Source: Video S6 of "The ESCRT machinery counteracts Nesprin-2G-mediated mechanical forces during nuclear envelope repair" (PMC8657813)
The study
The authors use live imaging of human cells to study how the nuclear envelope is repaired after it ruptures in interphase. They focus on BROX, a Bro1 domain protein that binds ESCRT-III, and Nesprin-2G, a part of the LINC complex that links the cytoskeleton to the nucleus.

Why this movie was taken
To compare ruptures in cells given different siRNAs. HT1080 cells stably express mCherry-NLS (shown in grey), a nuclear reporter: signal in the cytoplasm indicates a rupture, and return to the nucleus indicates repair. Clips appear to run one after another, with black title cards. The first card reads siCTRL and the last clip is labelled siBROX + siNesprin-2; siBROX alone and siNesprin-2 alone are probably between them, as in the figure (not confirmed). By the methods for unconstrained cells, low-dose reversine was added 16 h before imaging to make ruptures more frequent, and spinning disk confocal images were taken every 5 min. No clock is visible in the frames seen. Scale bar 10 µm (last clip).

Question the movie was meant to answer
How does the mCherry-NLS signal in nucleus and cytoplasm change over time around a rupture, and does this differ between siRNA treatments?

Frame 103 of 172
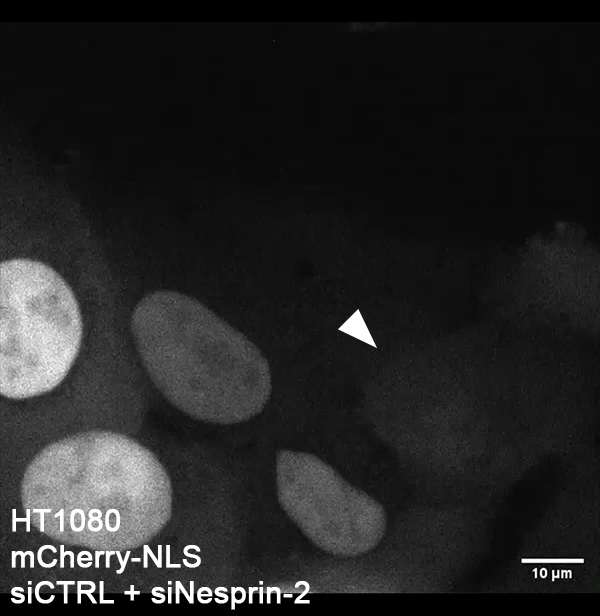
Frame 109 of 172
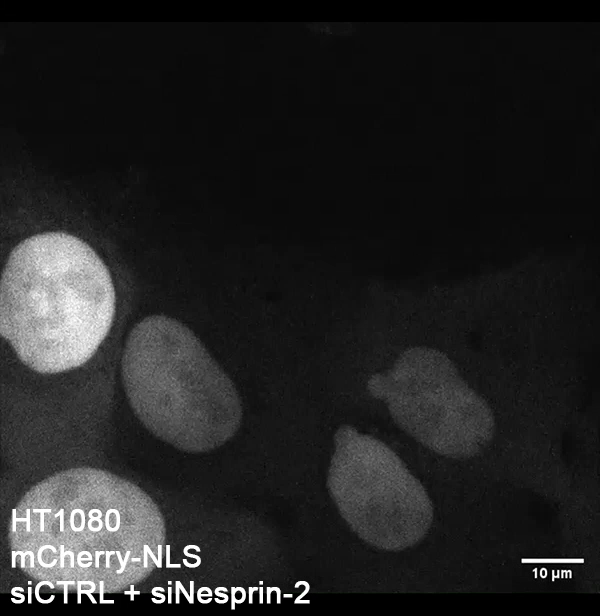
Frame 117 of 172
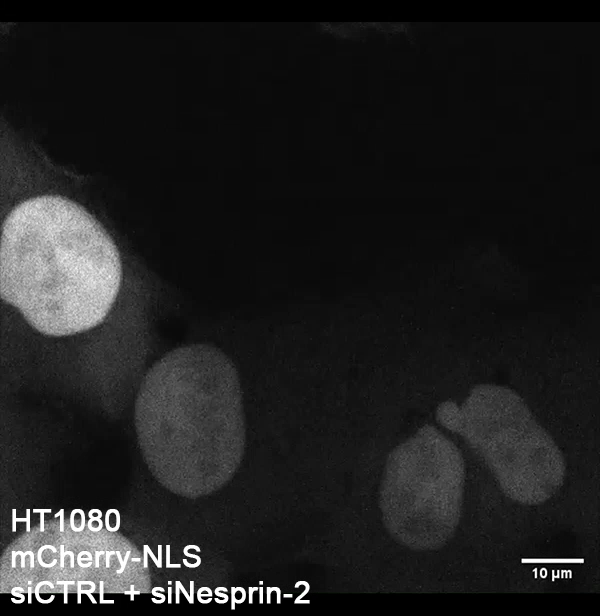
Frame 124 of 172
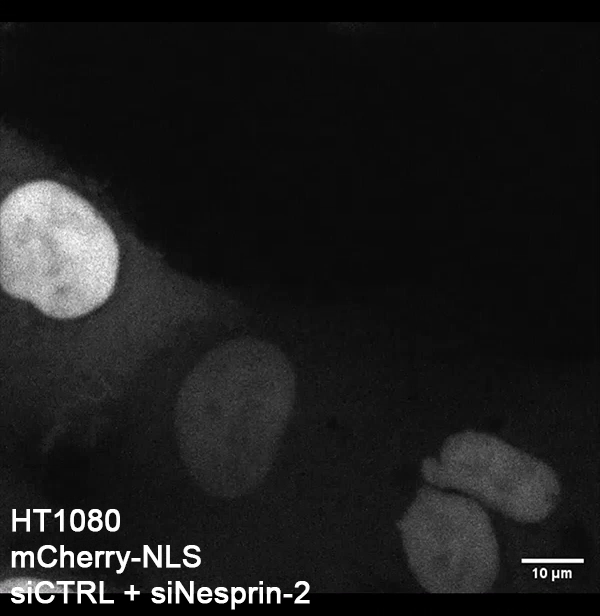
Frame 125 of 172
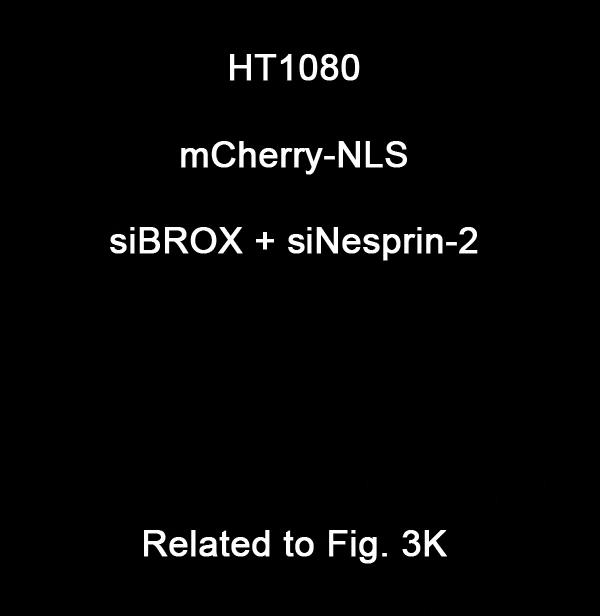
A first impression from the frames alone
The bud of one nucleus and the nub of its neighbour point toward the same gap: a possible chromatin bridge or shared strain point. At frames 108-109 the upper nucleus has a knob and the lower one a nub in the gap between them. By frames 117-118 the necked bud and the tip of the lower nucleus nearly meet, and the bud stays at this junction to frame 124. Reversine causes missegregation, and chromatin bridges are known to deform joined nuclei and promote envelope rupture. If these are sisters linked by thin DNA too dim for a soluble reporter, that link could explain the facing herniations, the repeat breaches and the synchronous leak. No bridge is visible, and simple crowding would also fit.

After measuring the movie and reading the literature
Neighbouring nuclei's buds drift together; no bridge seen
Two neighbouring nuclei each carry a small bulge, and the bulges end up close together as the nuclei press against each other, but they formed about 20 µm apart, never pointed at each other at the same time in the frames measured, and no thread joins them in this reporter.

In the Nesprin-2-depleted clip, two neighbouring nuclei each have a small bulge. The first reader proposed that they point at one gap because a chromatin bridge joins sister nuclei. The deciding tests, a DNA or BAF label and lineage tracing, cannot be run here, so a bridge is neither shown nor excluded.

The bulges are real. The upper bud grows from about 1 µm at frame 102 to about 3 µm at 118; the lower nub stays near 1 µm or less. Their tips lie about 3 µm apart at frames 115-118.

They do not face each other. In 0 of 16 measured frames do both point within 45 degrees of the other tip. They arise at frames 98-101, with tips about 20 µm apart and nuclear edges nearly 10 µm apart, the lower one pointing well away. Earlier, at frame 86, the lower nucleus had a bud on its far side, although the nuclei almost touched. The tips converge as the gap closes. No thread rises above background in 5 of 5 testable frames, where a simulated thread of three grey levels would; bare or curved DNA could escape this test.

One result favours the reader. Both nuclei lose reporter in frame 110, with a clear rise in the lower cell's cytoplasm, little rise in the upper's, and no change in a control nucleus. A dark line separates the cells. But this is one of the pair's three leak times, and close contact at 93-94 and 116-124 brought no double leak.

Across this movie a discrete bulge is seen before 5 of 8 ruptures, in 3 of 6 nuclei; in three ruptures none is clear. One other pair, in Video S1, has parallel same-side bulges, and only one of its nuclei ruptures. Videos S2 and S5 are poor tests.

The source paper mentions DNA herniations at ruptures and used reversine because it makes bridges and predisposes to rupture. Figure 3J-K pools events and shows no images of this pair; Figures S1 and S3 show no paired bulges. The nearest paper opened, PMC13761373, already reports buds that precede repeated rupture. What is left is one pair's geometry and one shared leak.

I infer ordinary herniations on nuclei that crowded together, about 65% likely; a bridge, about 15%. The cause of the bulges, and whether they are the holes, is untested.

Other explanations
1. Chromatin bridge between sisters, intact or broken: about 15%. For: reversine was chosen because it makes bridges that predispose to rupture; similar nuclear size; double leak at 110; bridges can bend sharply (PMC7347108), so off-axis buds do not exclude one. Against: no thread in 5 of 5 frames, bud of L on the far side at 86, 2 of 3 leak times not shared. The thread test covers a reporter-filled thread in one plane on the straight tip-to-tip line, not bare or curved DNA.
2. Contact or pulling between the cells triggers leaks: about 18%, and could add to the main account. For: gap fell 5.5 to 4.0 µm from 108 to 109. Against: 0.8-1.5 µm gaps at 93-94 and 0.2-1.2 µm at 116-124 brought no double leak.
3. Display, focus or splice artefact: about 2%. The control nucleus is unchanged at 110 and the cytoplasm of L brightens.

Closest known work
Nearest: PMC13761373 (opened, passages). Same: bud first, then repeated rupture of a nucleus with a long-lived bud, by NLS reporter. Differs: MEFs, single nuclei. Left over here: only the geometry of one pair and one shared leak. 
PMC12528419 (opened, passages): bridges put daughter nuclei under Nesprin-2-dependent tension. Differs: bridges are labelled. 
PMC7347108 (opened, passages): interphase bridges bend and break by actomyosin; 36% of breakages (n=58) without detectable rupture of the primary nucleus. Differs: visible bridges. 
Maciejowski 2015, cited by the source, could not be opened. 
Two searches for paired sister blebs or simultaneous rupture of neighbours gave no match in titles or abstracts.

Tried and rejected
Global threshold segmentation merged nuclei and cytoplasm; replaced by seeded half-maximum masks. Frames 103-106 and 110-113 left out of the angle table: low contrast after leaks. Automatic tips on the lower mmc2 nucleus sometimes took the opposite lobed end (96, 101-102, 105-107, 111) and were dropped on sight. The bulge heights in a check for 93-96 are below 0.4 µm and are not used. Thread scores after 114 are unusable, edges too close. My earlier statement that bulges accompany rupture generally was withdrawn: 5 of 8 ruptures only. No p value for the double leak: too few events, selected clips.

